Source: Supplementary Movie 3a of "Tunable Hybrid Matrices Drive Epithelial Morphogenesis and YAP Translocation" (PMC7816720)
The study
The authors mix Matrigel (always 4.4 mg/mL) with a synthetic fibrous polyisocyanide (PIC) gel. They vary the PIC concentration, which sets stiffness, and the density of the cell-adhesive peptide RGD on it, and test how these affect the shape, polarity and mechanosensing of Madin-Darby Canine Kidney (MDCK) epithelial cells.

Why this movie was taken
It follows cells over time on the softest hybrid, PIC/M-0.5-16 (0.5 mg/mL PIC, 16 µM RGD, storage modulus around 10 Pa). Cells were seeded as a suspension on top of the set gel; no inhibitor is mentioned. Single panel, greyscale transmitted light, no fluorescent marker. The printed clock runs from day 0, 2:00 to day 10, 16:00 over 204 frames (about 1.25 h per frame on average). Field 0.85 x 0.63 mm; scale bar 200 µm.

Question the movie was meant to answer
How do MDCK cells seeded on this gel behave over days, and what kind of multicellular arrangement, if any, do they make?

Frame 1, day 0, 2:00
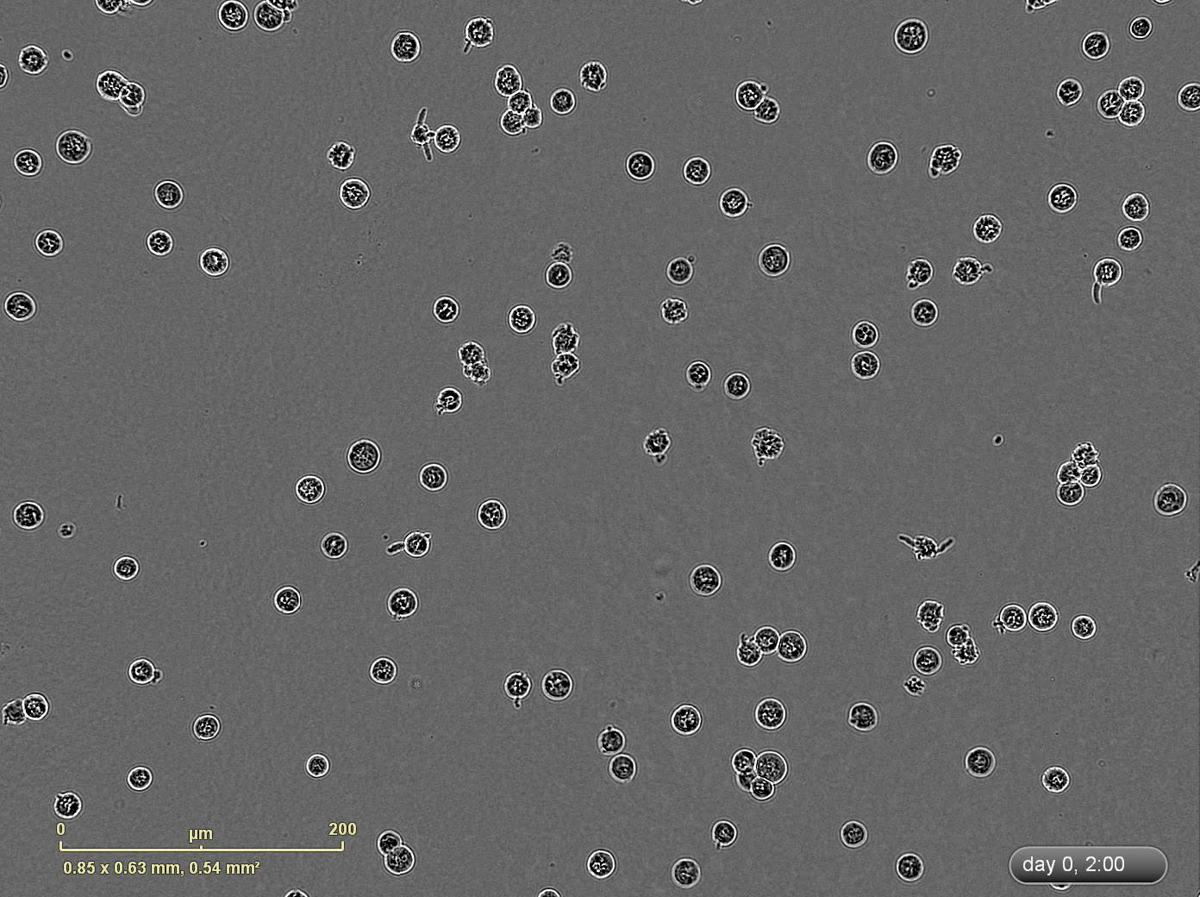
MDCK cells are kidney tubule epithelial cells that build tissue by balancing two kinds of adhesion. Integrins grip the matrix, here RGD on the PIC fibres and laminin and collagen IV from Matrigel, while E-cadherin joins neighbours, and actomyosin pulls on both. In other work, MDCK cells spread into flat sheets on stiff surfaces and form hollow, polarised cysts inside Matrigel. This experiment asks which arrangement they choose on top of a gel of about 10 Pa, which should resist traction so weakly that cells may not spread, yet may be easily pulled and remodelled.

Two hours in, the population is still close to a suspension: roughly a hundred cells, most of them single, round and about 20 µm across, with smooth outlines showing that they have not spread. A minority have begun to engage their surroundings or deform their cortex, with ruffled, knobbly edges, and a few extend finger-like processes up to about a cell length long. These are probably actin-driven protrusions probing the fibres, although blebs left from detachment could explain the knobbly outlines. Some cells touch in groups of two to four, but their rounded borders suggest that junctions have not yet flattened them together; these contacts may simply reflect how they settled.

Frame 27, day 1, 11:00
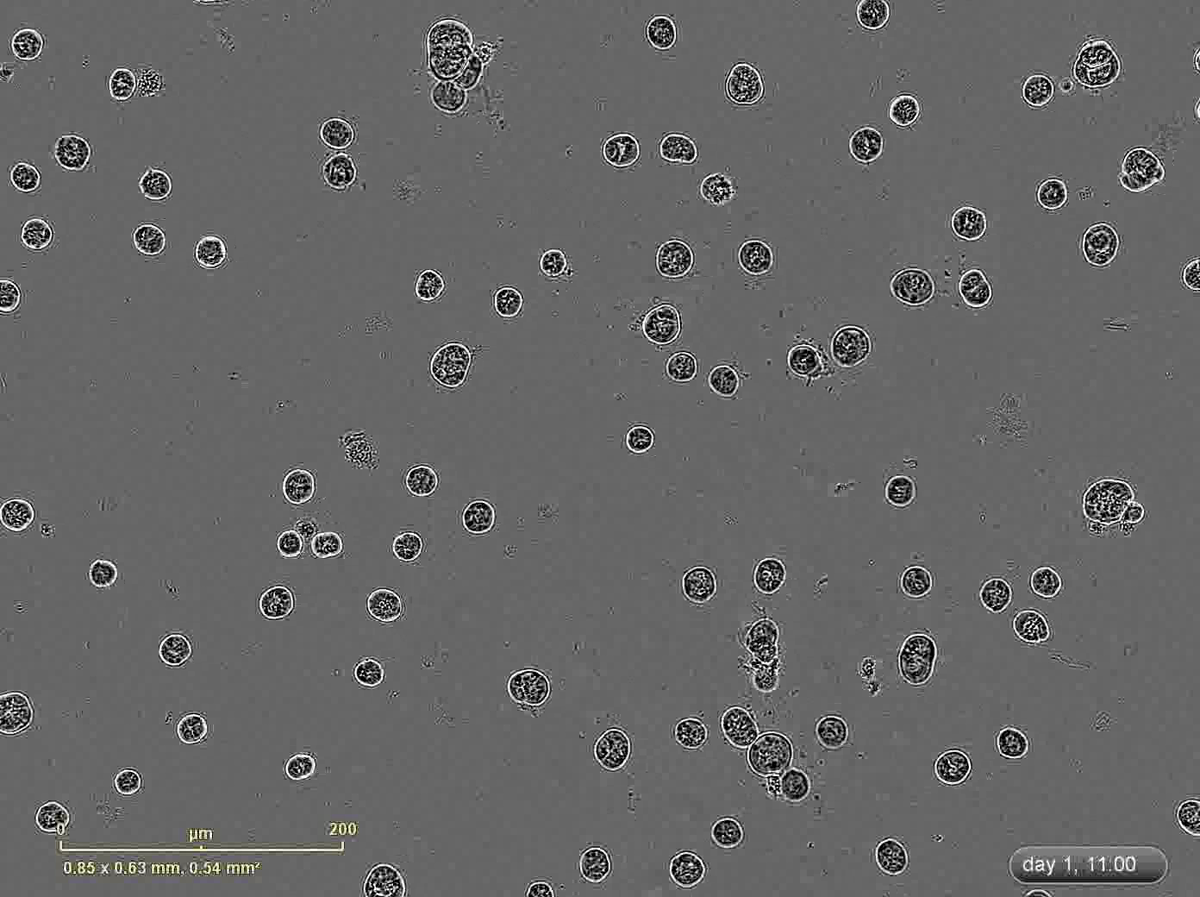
The cells are settling into cell-cell adhesion rather than spreading. After 33 hours, nearly all remain round and smooth-edged, with no lamellae, and most isolated cells hardly move relative to their neighbours. On a gel this soft, integrin adhesions probably meet too little resistance to mature and support crawling.

Where cells already touched, they have drawn together: a foursome near one edge was compact by 9:00 on day 0, then a neighbour that had pointed a tapered end toward it reached it by 22:00, and the joined body was round again by 2:00 on day 1. This order fits E-cadherin contacts expanding while cortical actomyosin minimises exposed surface. One isolated cell became a tight doublet with no neighbour joining it, probably by division.

Most short early processes were gone within an hour and all by 9:00, so they were probably blebs or failed protrusions. Separately, smooth curved strands over 150 µm long linked several cells near the lower edge from 9:00. They are probably a fibre bundle or debris, being too long and uniform for protrusions of 20 µm cells. Cells swung them aside by 20:00, wound them around one cell early on day 1, and they were gone by 8:00, so even these rounded cells seem able to grip and pull. No lumen is evident.

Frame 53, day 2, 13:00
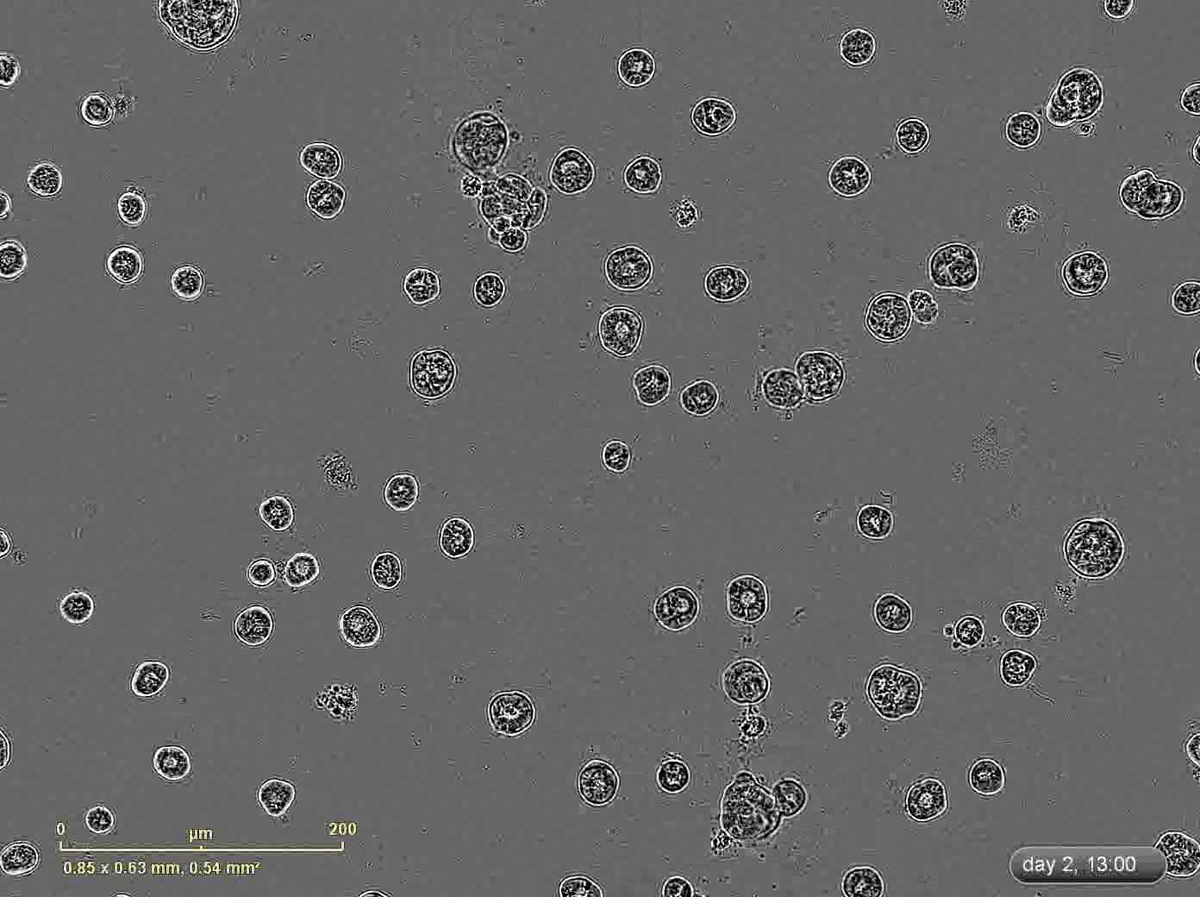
The cells are building compact multicellular spheroids by two routes: neighbours merge, and isolated bodies enlarge in place. A doublet lying roughly two cell widths from a single cell turned over from hour to hour, then did most of the travelling, nearly 30 µm, to meet it by about 19:00 on day 1; together they formed a clump that has since rounded. Three touching bodies likewise became one lobed mass by 20:00. Merging takes hours and rounding longer, consistent with expanding E-cadherin junctions and cortical tension. The tumbling suggests that the doublet moved actively, although contraction of fibres between the cells could also have drawn it in.

Many bodies with no merging partner have widened and look partitioned inside, probably through division. From early day 2, several show a persistent central spot with radially arranged contents. This may be an incipient lumen where apical surfaces meet, but optics could mimic it without a polarity marker.

Survival is uneven: at least three isolated cells broke down into granular remnants, possibly by anoikis, death from inadequate adhesion. Lasting spreading is still absent.

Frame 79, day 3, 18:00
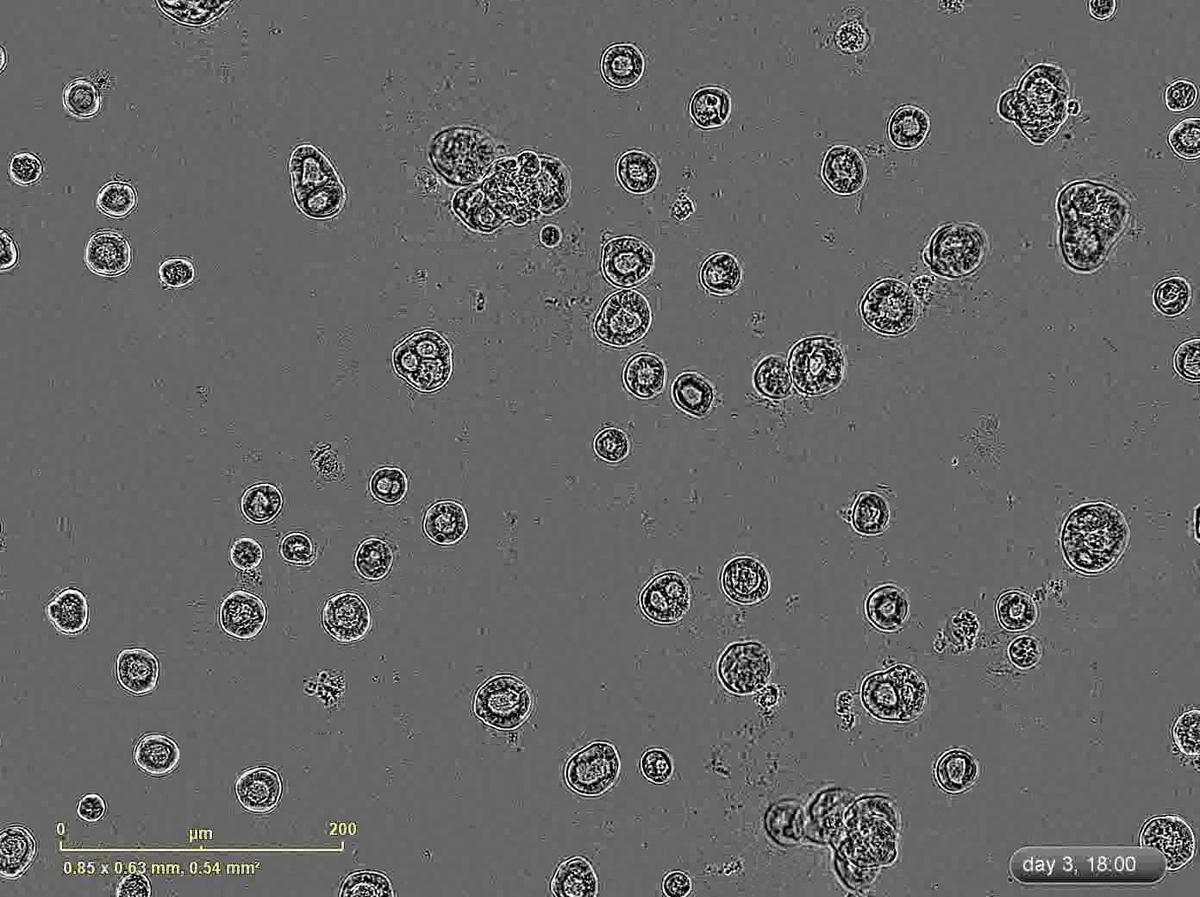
The cells are now organising as epithelial cysts while still merging. Many small spheroids have a sharply bordered central compartment ringed by radially arranged cells, persisting across hours, so the central spots noted earlier are probably lumens. Neighbours likely orient apical surfaces inward and secrete fluid there, although only polarity markers could prove it.

Merged bodies can carry several compartments: a long-touching pair became one teardrop by 14:00 on day 3, with two compartments inside one outline. Their outer junctions probably fuse before their lumens do.

Larger aggregates now engulf whole spheroids. A two-lobed body joined its neighbour by 22:00 on day 2, stayed lobed for hours, then smoothed. A narrow cellular bridge between a spheroid and a ragged cluster shortened within about five hours, suggesting active contraction. The lowest cluster moved sideways and absorbed another spheroid, so its anchorage is probably weak.

At least two more small bodies broke into granules; no sheet has formed.

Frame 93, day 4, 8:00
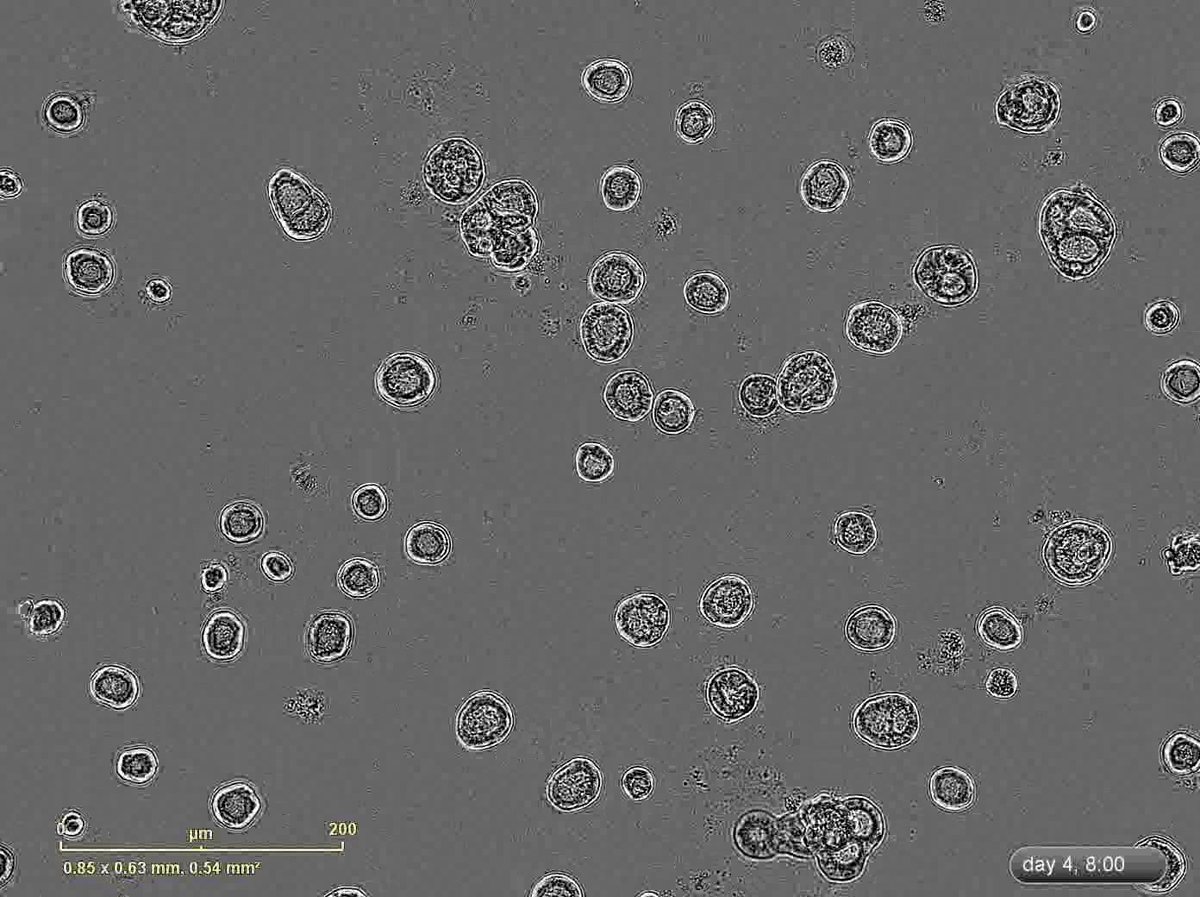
The cysts are maturing and compacting, while outright fusion between neighbours has slowed. The three-lobed spheroid, which held three compartments, became a single round body between 20:00 and 23:00 on day 3 and stayed round. Cortical tension probably smoothed its outline, and its lumens may have joined, but only an apical marker could show that. The long ragged aggregate drew into a shorter, lobed mass with clear compartments inside, and the upper-right one also rounded.

By contrast, several cysts touch without merging. Two adjoining pairs kept a sharp border throughout, and a third pair closed its gap by early day 4 yet stayed distinct. These cysts probably now present basal surfaces outward, perhaps coated with basement membrane, leaving little exposed E-cadherin to join. Slow fusion beyond this 14-hour window remains possible.

Many central compartments look fainter now, but they were clear at 6:00, so focus rather than lumen collapse explains this. No sheet has formed.

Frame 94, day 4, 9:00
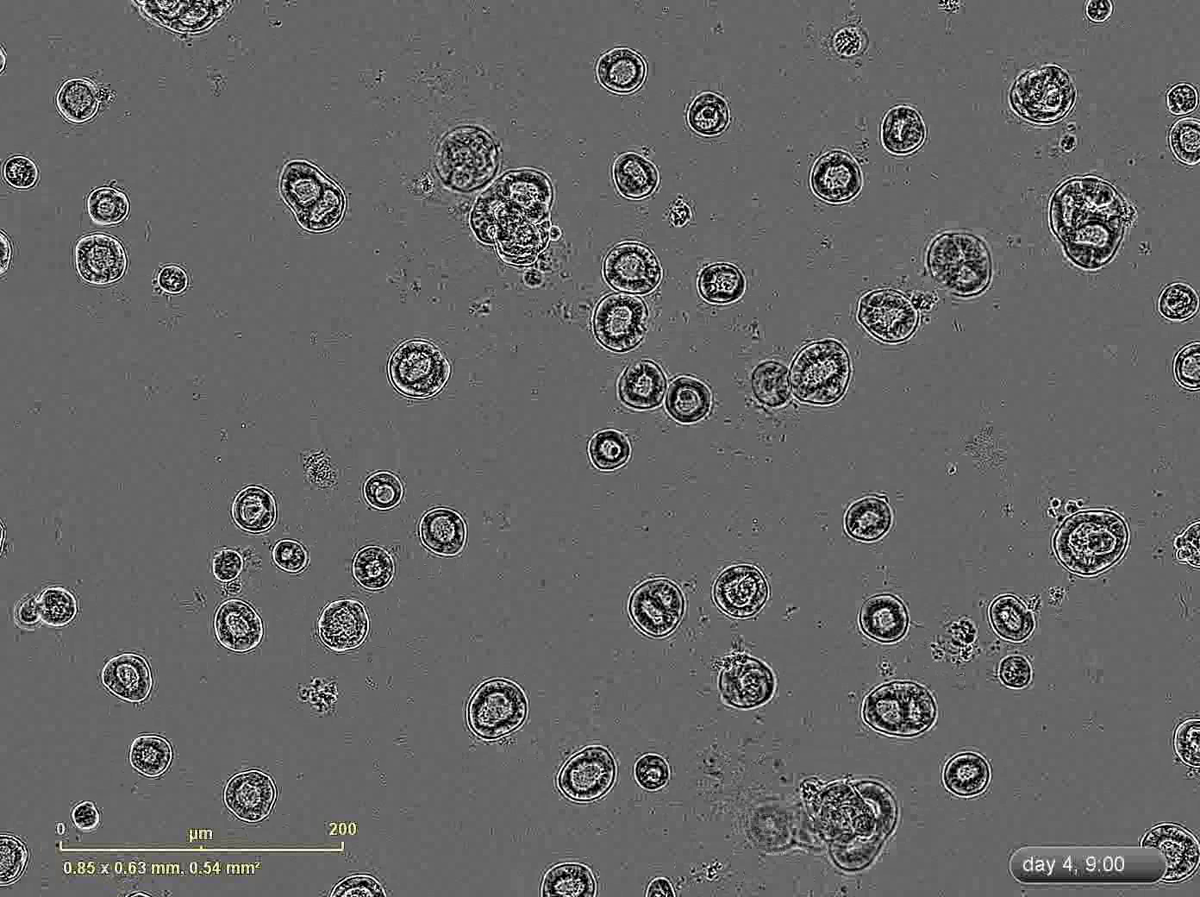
The cysts probably did little in this single hour. The whole field shifted together and the focal plane changed, so the new clarity mostly exposes architecture that was already there. Most isolated spheroids, even small ones, now show one central compartment inside a thick ring of radially arranged material, which supports the view that lumens persisted while they looked faint at 8:00. Cells around each lumen probably share an apical surface and pump in fluid, though this remains unproven without markers.

The teardrop formed by merging still holds two compartments with cells between them, about 19 hours after they were first seen under one outline, so lumen fusion lags well behind outer fusion. Some other oval bodies also hold two; these could come from mergers or from misoriented divisions.

One member of the lowest cluster and the smaller cyst of a touching pair blurred while their neighbours stayed sharp, so adjoining bodies probably sit at different heights. The touching pairs remain separate.

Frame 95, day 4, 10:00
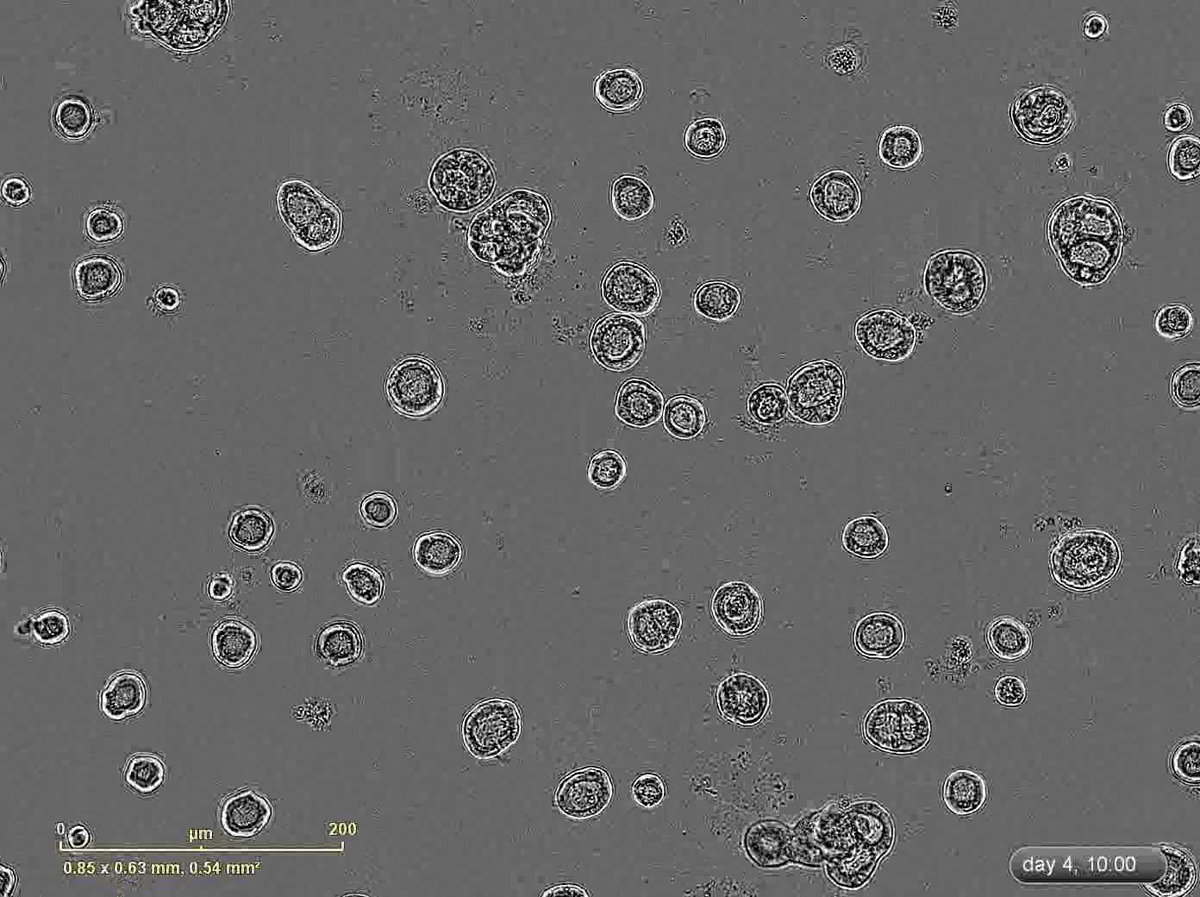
The cysts keep their architecture through this hour, with no new fusion, lumen opening or spreading visible. The whole field shifted again, and refocusing dulled many central compartments that were crisp at 9:00, so this is not evidence of lumen collapse. The teardrop still contains two bodies under one outline, and the touching pairs keep sharp borders, consistent with slow or stalled fusion.

The two blurred cysts noted earlier are now sharp and intact, supporting a height difference rather than damage. One joins the lowest cluster through a narrow intermediate body, so that aggregate is still a chain of partly merged units, while the large round cyst beside the upper cluster shows a heavily subdivided interior but remains distinct.

Several cysts look slightly smaller, and a few have flattened or dented edges. Cortical contraction or fluid loss could do this, but refocusing explains it equally well, so later frames must show whether it lasts.

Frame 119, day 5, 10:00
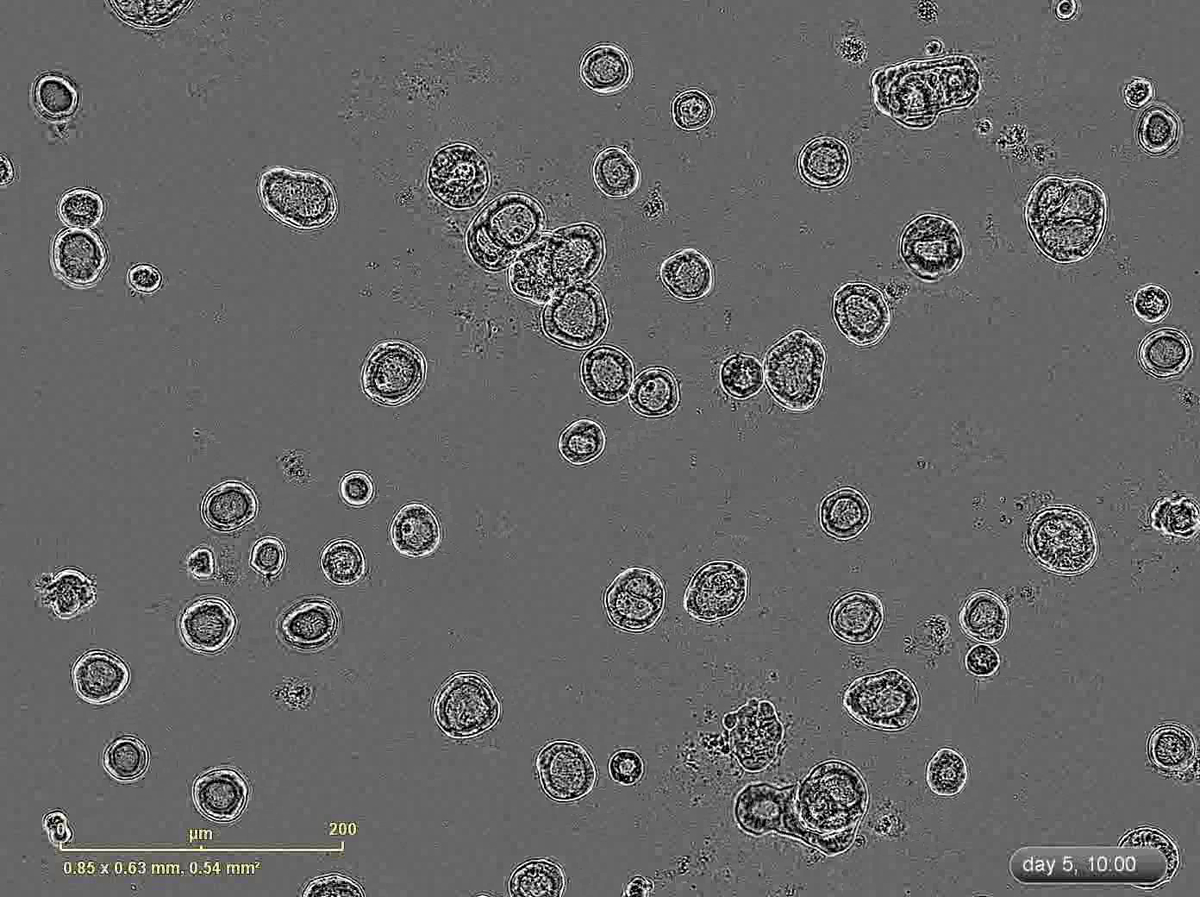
Fusion has resumed, led by aggregates that first lose their smooth outline. In the cluster beside the large round cyst, one lobe became a granular rosette by 22:00, extended over about eight hours to the neighbouring pair, and by 10:00 shared an outline with one cyst while touching the other. The large cyst near the upper right likewise turned ragged, travelled nearly 70 µm, shed granules and spread across a smaller cyst, whose rounded border still shows within the mass, so the two overlap but may not have fused. The cells of both aggregates probably loosened their epithelial order and exposed adhesive, protrusive surfaces, while smooth pairs still touch without merging. So the earlier slowdown was not a permanent block.

The cyst above the lowest cluster has also become a blebbed, grape-like mass amid granules, and has not merged. It may be dying, or its living cells may be rounding up as they lose epithelial order.

The teardrop lost its visible partition by about 14:00 on day 4 and later shortened to an oval, consistent with its lumens joining. Most isolated cysts stayed round or grew slightly, so the earlier apparent shrinkage did not last.

